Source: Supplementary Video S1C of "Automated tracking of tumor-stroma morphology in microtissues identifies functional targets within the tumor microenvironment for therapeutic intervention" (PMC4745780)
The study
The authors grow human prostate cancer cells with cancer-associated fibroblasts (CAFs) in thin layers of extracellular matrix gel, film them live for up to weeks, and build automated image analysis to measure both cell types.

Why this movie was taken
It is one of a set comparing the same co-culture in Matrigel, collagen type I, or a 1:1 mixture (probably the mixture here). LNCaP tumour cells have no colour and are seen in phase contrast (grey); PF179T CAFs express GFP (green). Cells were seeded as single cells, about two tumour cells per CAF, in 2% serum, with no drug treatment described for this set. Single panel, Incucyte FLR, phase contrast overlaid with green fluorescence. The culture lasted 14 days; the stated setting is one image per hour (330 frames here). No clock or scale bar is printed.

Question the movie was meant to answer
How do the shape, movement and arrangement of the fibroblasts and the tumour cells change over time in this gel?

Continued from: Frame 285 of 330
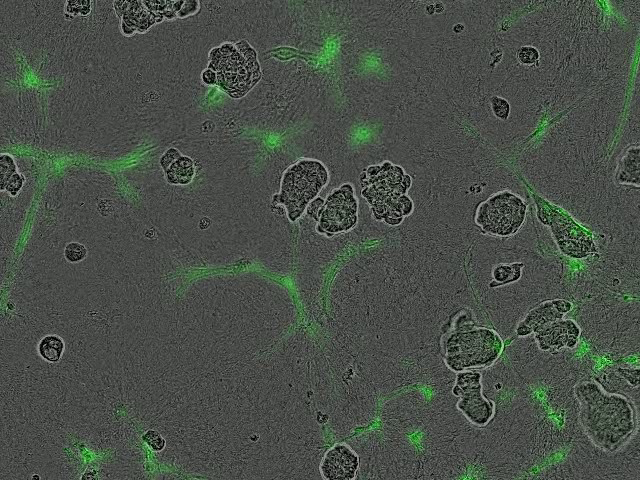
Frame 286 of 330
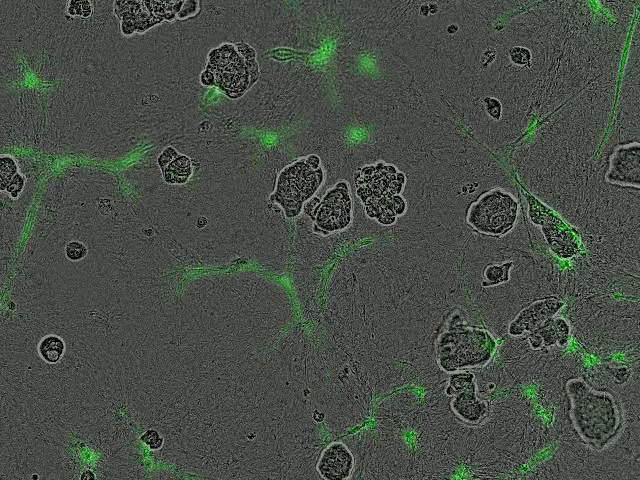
The gel suddenly shortens again after hours of near rest. Within one hour, tumour clusters, debris and GFP-positive fibroblasts on the far side all shift inward together by about 1.5% of the field width. The displacement falls off smoothly to almost nothing at the opposite margin, a shortening of nearly 2% mainly along one axis, with only slight convergence of the upper and lower margins. Such graded, shared displacement cannot be independent migration, and no matching jump occurs then in the presumed Matrigel and collagen companion cultures. A gel edge or attachment probably gave way and stored tension was released, as when anchored fibroblast-populated collagen is freed [PMC6650198]. A handling disturbance is also possible, and the movie does not show whether fibroblasts or the matrix itself stored the tension.

The hub, its fork and the two-cluster bridge survive, as expected if cells ride with the matrix. The body on the long far-side process now shows a granular, multicellular interior with GFP mostly along its outer edge, strengthening the reading of a fibroblast-sheathed tumour cluster. Sharper lobes on several other clusters probably reflect focus, since so many appear at once.

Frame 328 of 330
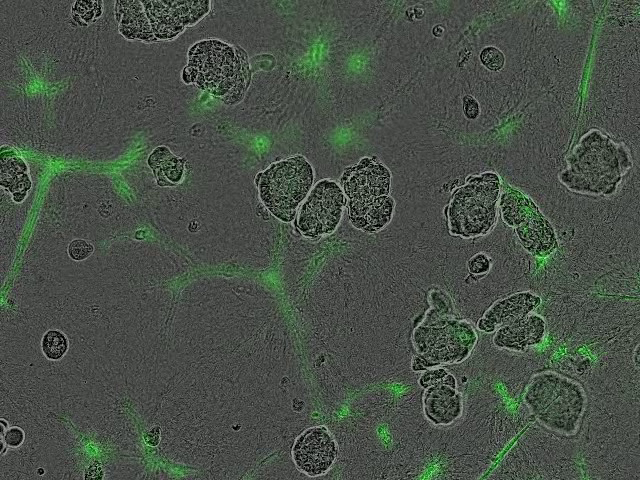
The tumour clusters crowd together as they grow and as the gel settles after its jump. The inward shift roughly halves each hour or two at first, then continues slowly, as a viscoelastic gel would relax after losing an attachment; the field shortens by a further 6% over these 42 hours. The two bridged clusters close their gap gradually. Whole-gel shortening accounts for part of this and cluster growth may supply more, so a pull along the bridge is possible but not needed. The three central clusters now abut, and the isolated cluster meets the fibroblast-sheathed body, whose long process withdraws.

The far-corner cluster absorbs its merged lobe within about 21 hours, as cortical tension and adhesion would do, only more slowly than I allowed.

The hub fibroblast lengthens its lower process to the lower-margin chain, and a spindle-shaped GFP-positive cell appears beside its left arm. Above, another fibroblast touches the upper cluster, then loses that process within seven hours, leaving a pale round body. The tumour cell's large vacuole-like inclusion shrinks away within about five hours, so lasting stress is unlikely.

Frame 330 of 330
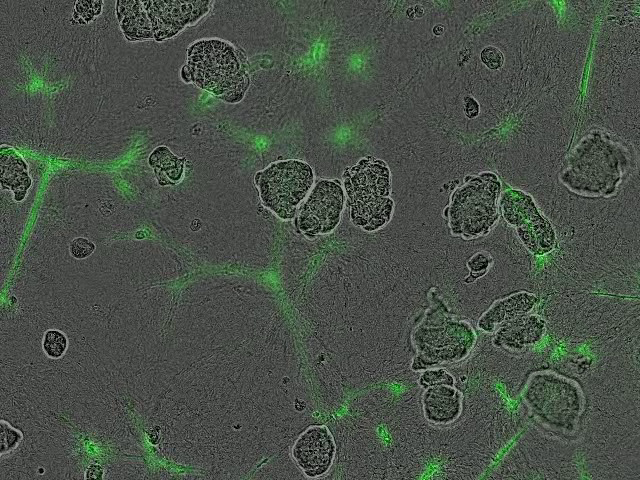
Over these last two hours the fibroblast network holds while some tumour cells quickly change shape. Near the lower margin, beyond the GFP-positive chain, a few smooth round LNCaP-like cells turn ragged within an hour and then form one angular body, perhaps cells flattening against each other after rounding, or early damage. The round cluster touching the hub's lower end becomes angular and narrower in both steps, possibly through local fibroblast pull. The larger bridged cluster's finger-like lobe thins to a point, and a small cell nearby thickens its short tail. Blur on several far-side clusters makes these outlines less certain, and none yet amounts to invasion.

The fibroblast on the sheathed cluster redistributes its GFP from patches into a streak between the lobes, suggesting its processes still move over the tumour surface. The hub and fork persist, and further gel contraction is not resolvable. The culture ends with compact, adherent tumour clusters among branched fibroblasts that contact some of them and probably deform the surrounding matrix.

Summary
In this co-culture, fibroblasts spread, branch, migrate and are sometimes lost, while LNCaP-like cells divide, adhere and round into compact clusters inside a gel that itself shortens. Times assume hourly frames.

Both populations begin rounded and scattered. Tumour cells and debris drift inward together from the first hours, before the fibroblasts spread; the field shortens by about 4% in 16 h and a further 7% by 2.5 days, then drift slows. By about 16 h many fibroblasts have spikes and long processes. By 3.4 days they form branched chains whose arms keep retracting and regrowing.

Some tumour cells die early. From about day 3 to day 5, many survivors become doublets and small clusters, probably by division with E-cadherin holding the daughters together. Fibroblasts reach several clusters by about day 7, but at days 6.6–7 four of them abruptly lose their GFP, including the central hub cell; single losses follow at days 8.9 and 10.2. A central fibroblast captures a small round body and moves to an oval cluster by day 10.

Later growth includes merging (days 11–12). An abrupt shared inward shift near day 12 decays over hours. By day 13.7, large compact clusters crowd together among persistent but changeable fibroblast branches.

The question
The fibroblasts change from round to spiky, then to elongated or branched cells (frames 1, 17, 82). They migrate intermittently and form chains, some touch tumour clusters, and some are lost (124, 166, 241, 253, 330). The tumour cells never become lasting spindles or invade. They grow as rounded or lobed clusters, and their displacement is mostly passive, with neighbouring clusters meeting late (60, 124, 286, 328).

The companion movies, identified only by file order, help. In the presumed Matrigel gel the fibroblasts stay round and the clusters grow large; in the presumed pure collagen the fibroblasts lengthen and cross the field within days. The behaviour here lies between, as expected for a mixture, and supports collagen as the cue for fibroblast spreading. The early inward drift occurs in the Matrigel companion but not in the collagen one, so it cannot be credited to fibroblast pulling. Focus changes, overlap and unmarked tumour cells limit tracking, no tension or adhesion is measured, and no single-cell-type control is available.

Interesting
1. The gel moves the cells. The early drift is shared with the culture of rounded fibroblasts, whereas the jump at frames 285–286 is peculiar to this movie and relaxes like a released viscoelastic gel. The displacements are clear; their causes are not. Embedded beads, cell-free gels of each type, edge imaging and blebbistatin given before any shift would separate matrix settling from fibroblast tension.

2. At least six fibroblasts lose their GFP within an hour or so and leave ghosts or specks (158–161, 166–167, 214–215, 244–245) while neighbours stay bright. Membrane rupture is likely, its cause unknown: low serum, light exposure or competition are guesses. A dead-cell dye, caspase reporter and unilluminated control would test it.

3. A tumour cluster appears sheathed by a fibroblast whose GFP redistributes over it (286, 330). Contact is likely, but true wrapping is only moderately certain. Confocal stacks with a tumour label, then laser ablation of the fibroblast, would test structure and function.

4. Tumour growth is very uneven: some cells stay single to the end while others form large clusters (82, 253, 330), and nearness to fibroblasts alone does not explain it. Lineage tracking, EdU and varied fibroblast density would help.

